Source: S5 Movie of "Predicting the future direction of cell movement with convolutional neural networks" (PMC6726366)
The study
The authors train a convolutional neural network (CNN) on single image patches of migrating cells, each labelled with one of four later moving directions, and ask which parts of the image the network uses.

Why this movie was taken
It overlays the network's output on phase-contrast time-lapse images of NIH/3T3 mouse fibroblasts on fibronectin-coated glass (20x objective, 37°C, 5% CO2). No genetic or drug treatment and no fluorescent marker is described. Images were collected every 5 min; no clock or scale bar is visible in the two frames checked. A box marks the patch given to the network; its colour is the predicted direction, not a measured one: red, upper right; blue, upper left; green, lower left; yellow, lower right. The caption also describes a heatmap from deep Taylor decomposition (DTD), showing how much each pixel contributed to the prediction. No heatmap is visible in the first or last frame, so when it appears is unsure. The file has 12 frames, about 5 distinct.

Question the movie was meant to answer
Which direction does the network predict for a cell at each time, how does the cell then move, and which image regions contribute to the prediction?

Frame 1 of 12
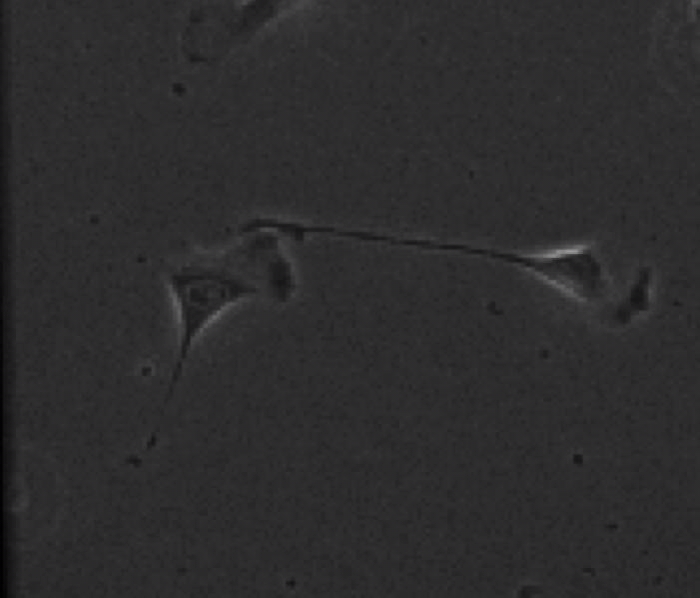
NIH/3T3 fibroblasts crawl on fibronectin by holding a front and a rear apart. In fibroblasts generally, Rac- and Arp2/3-driven actin assembly pushes out a thin lamellipodium, integrin adhesions anchor it, and myosin II pulls the body forward and peels off the rear, which stretches into a tail where adhesions release late. Shape therefore carries a record of polarity, and the experiment asks whether a network can read the coming direction from one image, and whether it relies on protrusions, tails or something else.

Two cells are already strongly polarized, each with a broad side opposite its tail. The left cell has a triangular, nucleus-containing body, a thin tail trailing toward the lower left, and a broad, flat sheet on the upper-right side ending in a dark, thicker margin, probably ruffling membrane. The right cell has a tail several body lengths long, while a dark patch ahead of its body probably marks the margin of a thin, low-contrast lamella. Its tail ends along the upper edge of the left cell's sheet; whether they touch is unclear. A third fibroblast reaches into view at the top, with a faint sheet toward the lower left.

These shapes suggest migration to the upper right, to the right and to the lower left, respectively, but one frame cannot show movement. No prediction or heatmap is displayed yet.

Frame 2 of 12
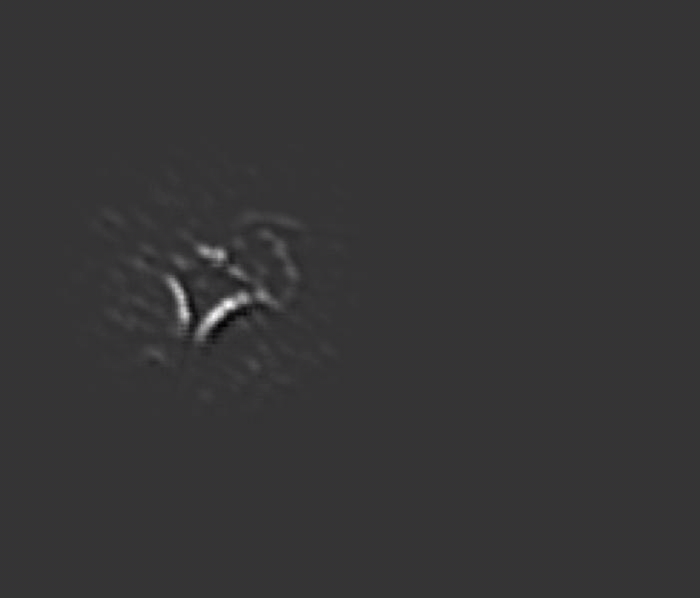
The left fibroblast has not visibly moved. The live image has been replaced by a map of the image features the network responds to, and its strongest marks fall on the same cell outline as before. The two concave edges where the body narrows into the tail carry a little under half of the map's signal. In adherent cells generally, such inward-curving edges are actin arcs under myosin II tension spanning adhesion sites (PMC8391736), so this rear taper probably records contractility and polarity.

Weaker marks follow the upper edge of the flat sheet near the body, the border between body and sheet, and more faintly the sheet's front margin; a faint arc above that margin lies on the end of the neighbour's tail. The nucleus gives only about 2%, and the thin tail beyond its root almost nothing. The network may therefore be responding more to the contractile rear than to the lamellipodium. However, the marks sit on the bright phase halos rather than on the dark cell interior, so optical contrast could explain part of this. The map has both positive and negative lobes, as signed edge features would, so I would not assume it is the DTD map. A companion movie of the same cells shows an unsigned map that also favours these two edges. No predicted direction is shown.

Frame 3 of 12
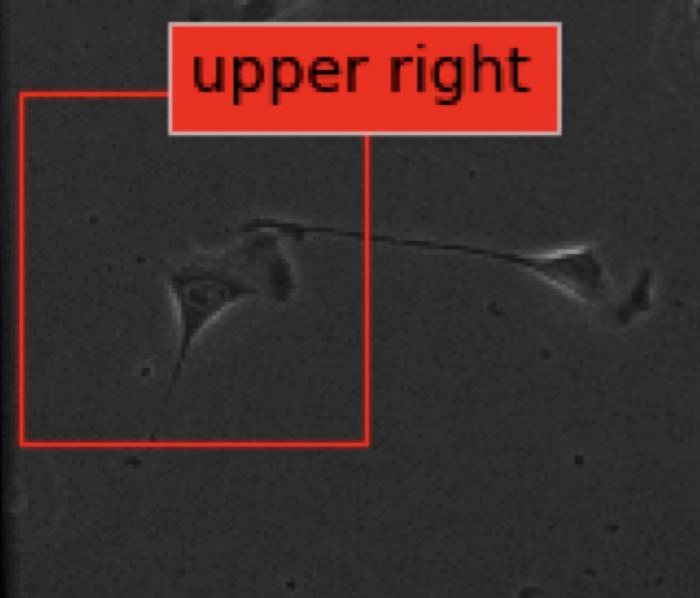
The left fibroblast keeps the same polarity, with its body, lower-left tail and upper-right sheet all in place, so no movement is visible yet. The network now calls its direction "upper right". That agrees with the axis from tail through nucleus to sheet: Rac-driven protrusion on the sheet side and myosin II-driven tapering at the rear would both point this way. It remains a forecast from shape, since the cell has yet to translocate.

The patch also includes the end of the right cell's long tail, which lies along the upper edge of the left cell's sheet. The faint upper arc in the earlier map falls on this tail end, so the neighbour may have contributed a little, about 2% of the signal. In fibroblasts generally, contact can paralyse ruffling at the touching edge and turn a cell (PMC4761371), but whether these two touch is still unresolved.

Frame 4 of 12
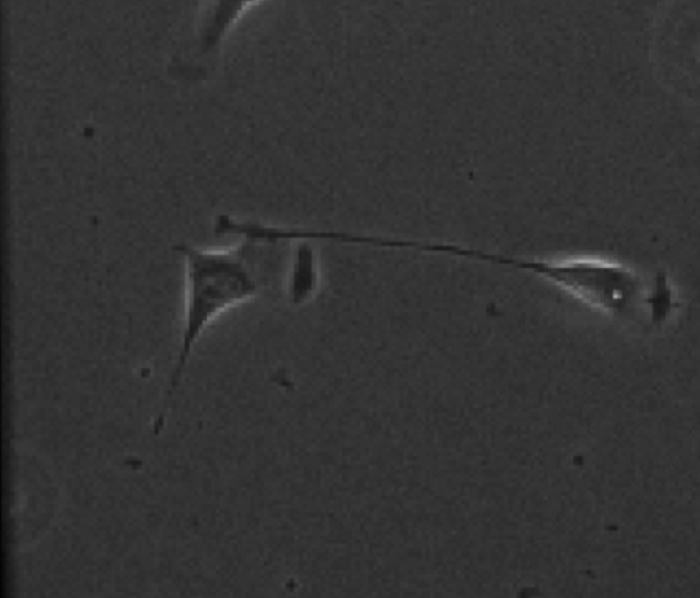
The left fibroblast has now translocated: its nucleus has shifted right and slightly upward by about a third of its own length, in line with the "upper right" forecast, though the step is more rightward than upward. Its leading margin advanced about one and a half times as far, so the lamella between them probably lengthened and thinned. The broad sheet has narrowed to an upright dark patch that looks detached, but is probably a thick ruffle joined to the body by a sheet too thin to see. The tip of the lower-left tail slid toward the body about as far as the front advanced. The rear therefore kept up in this step, so at least some rear adhesions released. In fibroblasts generally, tails retract irregularly and abruptly (PMC10881163), so one step cannot show the usual pace.

The left cell's upper edge now bows inward between its own corner and a point on the neighbour's tail just short of its end. Such an arc suggests tension between anchored points and makes contact more likely, without proving it. The right cell's front moved right, and its body right and slightly downward. Meanwhile its tail end did not hold still: it now reaches further left, away from its own body, and ends in a dark foot, so the tail lengthened at both ends. The third fibroblast at the top has extended further toward the lower left.

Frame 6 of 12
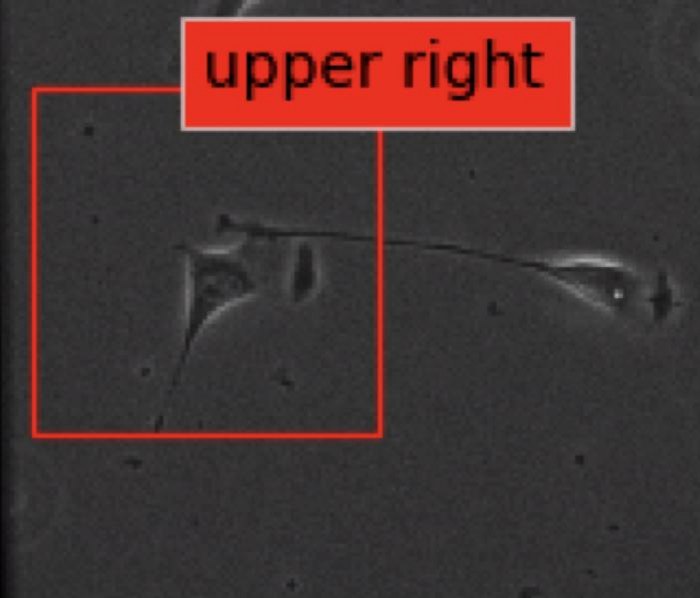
The fibroblasts have not visibly moved since the last live image: the left cell's nucleus, front ruffle and lower-left tail, and the right cell's stretched tail, all hold their places, so this is the same time point with the forecast added. The network again calls the left cell "upper right".

The feature map shown just before this forecast again favours the contractile outline. The two concave edges flanking the tail root give about 40% of its signal. The newly bowed upper edge, which faces the neighbour's tail, is now a third strong mark and gives about 15%. The front ruffle gives about 6%, the neighbour's tail a few per cent, and the nucleus and thin tail very little. As before, these edges also carry the brightest phase halos.

The repeated call fits a polarity axis that survived the first step, with the lamella still ahead of the nucleus and the tail still behind. In migrating cells generally, mutual inhibition between Rac1 and RhoA–ROCK helps keep the rear contractile (PMC7380942). The earlier, mostly rightward step also satisfies "upper right", since each label covers a whole quadrant.

The front ruffle lies almost directly to the right of the nucleus, so the upward part of the forecast may rest more on the tapering rear edges than on the front. Whether the cell continues this way is untested here.

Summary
NIH/3T3 fibroblasts crawl by keeping front and rear distinct. From other work, Rac-driven actin assembly extends the lamellipodium, while RhoA–myosin II contraction tapers the rear until its adhesions release. Cell shape therefore carries information about polarity.

The movie shows four biological time points, each as a live image, a feature map and a forecast. Images were collected every 5 min, but the interval between these time points is not shown. The left cell's nucleus kept moving right, by about a third of its own length and then about half of it twice. The first two steps also went upward; the third was nearly level, with the nucleus slightly lower. Its tail tip kept pace with the front in the first step, then lagged well behind the nucleus. In the last step the front advanced less than the nucleus, and its ruffle broke into two small dark lumps. The right cell moved right and slightly down, until its front reached the edge of the field, while its tail end extended steadily the other way. The third fibroblast, at the top from the start, extended toward the lower left and then left the view.

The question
The movie answers the question for one cell. The network calls the left cell "upper right" twice, then "lower right" twice. The first two calls fit the steps that followed, though both steps were more rightward than upward. The third fits only weakly, because that step was nearly level. The last is not tested.

The maps give most weight to concave body edges and very little to the nucleus or distal tail. At first the two edges flanking the tail root dominate. By the first "lower right" call, weight has moved from the left rear edge to the upper edge facing the neighbour's tail. In the last map the front ruffle gains weight. Contractile outline may therefore inform the calls more than the lamellipodium, but these edges also carry the brightest phase halos. The maps here are signed and edge-like, while the companion movie captioned as guided backpropagation shows the same live frames with smooth, unsigned maps. The two files or captions may have been exchanged; both kinds of map favour the body's concave edges. One cell and four calls cannot establish accuracy or causation.

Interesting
1. The right cell's tail end extended by about one nuclear length in all, opposite to the travel of its own body and of the left cell, and ended in a dark foot. The left cell's forward movement would not drag it that way, so backward protrusion is more likely, though contact forces are not excluded. The shift is fairly clear; its cause is not. Two-colour membrane labels with traction-force imaging, or laser cutting of the tail, would separate these.

2. The left cell's upper edge became concave and met the neighbour's tail at a point that hardly moved over the last three time points, while the nucleus moved on by about one nuclear length. The neighbour may provide an anchor, and may have helped narrow the front sheet. Confidence is moderate for the fixed point and low for its cause, since it could also be an adhesion to the glass. Compare isolated and touching cells using a Rac activity sensor and N-cadherin perturbation.

3. The left cell's tail tip retracted fast and then slowly while the nucleus sped up, and the front–nucleus gap closed only at the end. Front and rear therefore seem loosely coupled, and rear release may limit speed only at times. Confidence is moderate for the change and low for the mechanism, with only three steps. Track paxillin-labelled rear adhesions at short intervals while inhibiting ROCK, locally if possible.

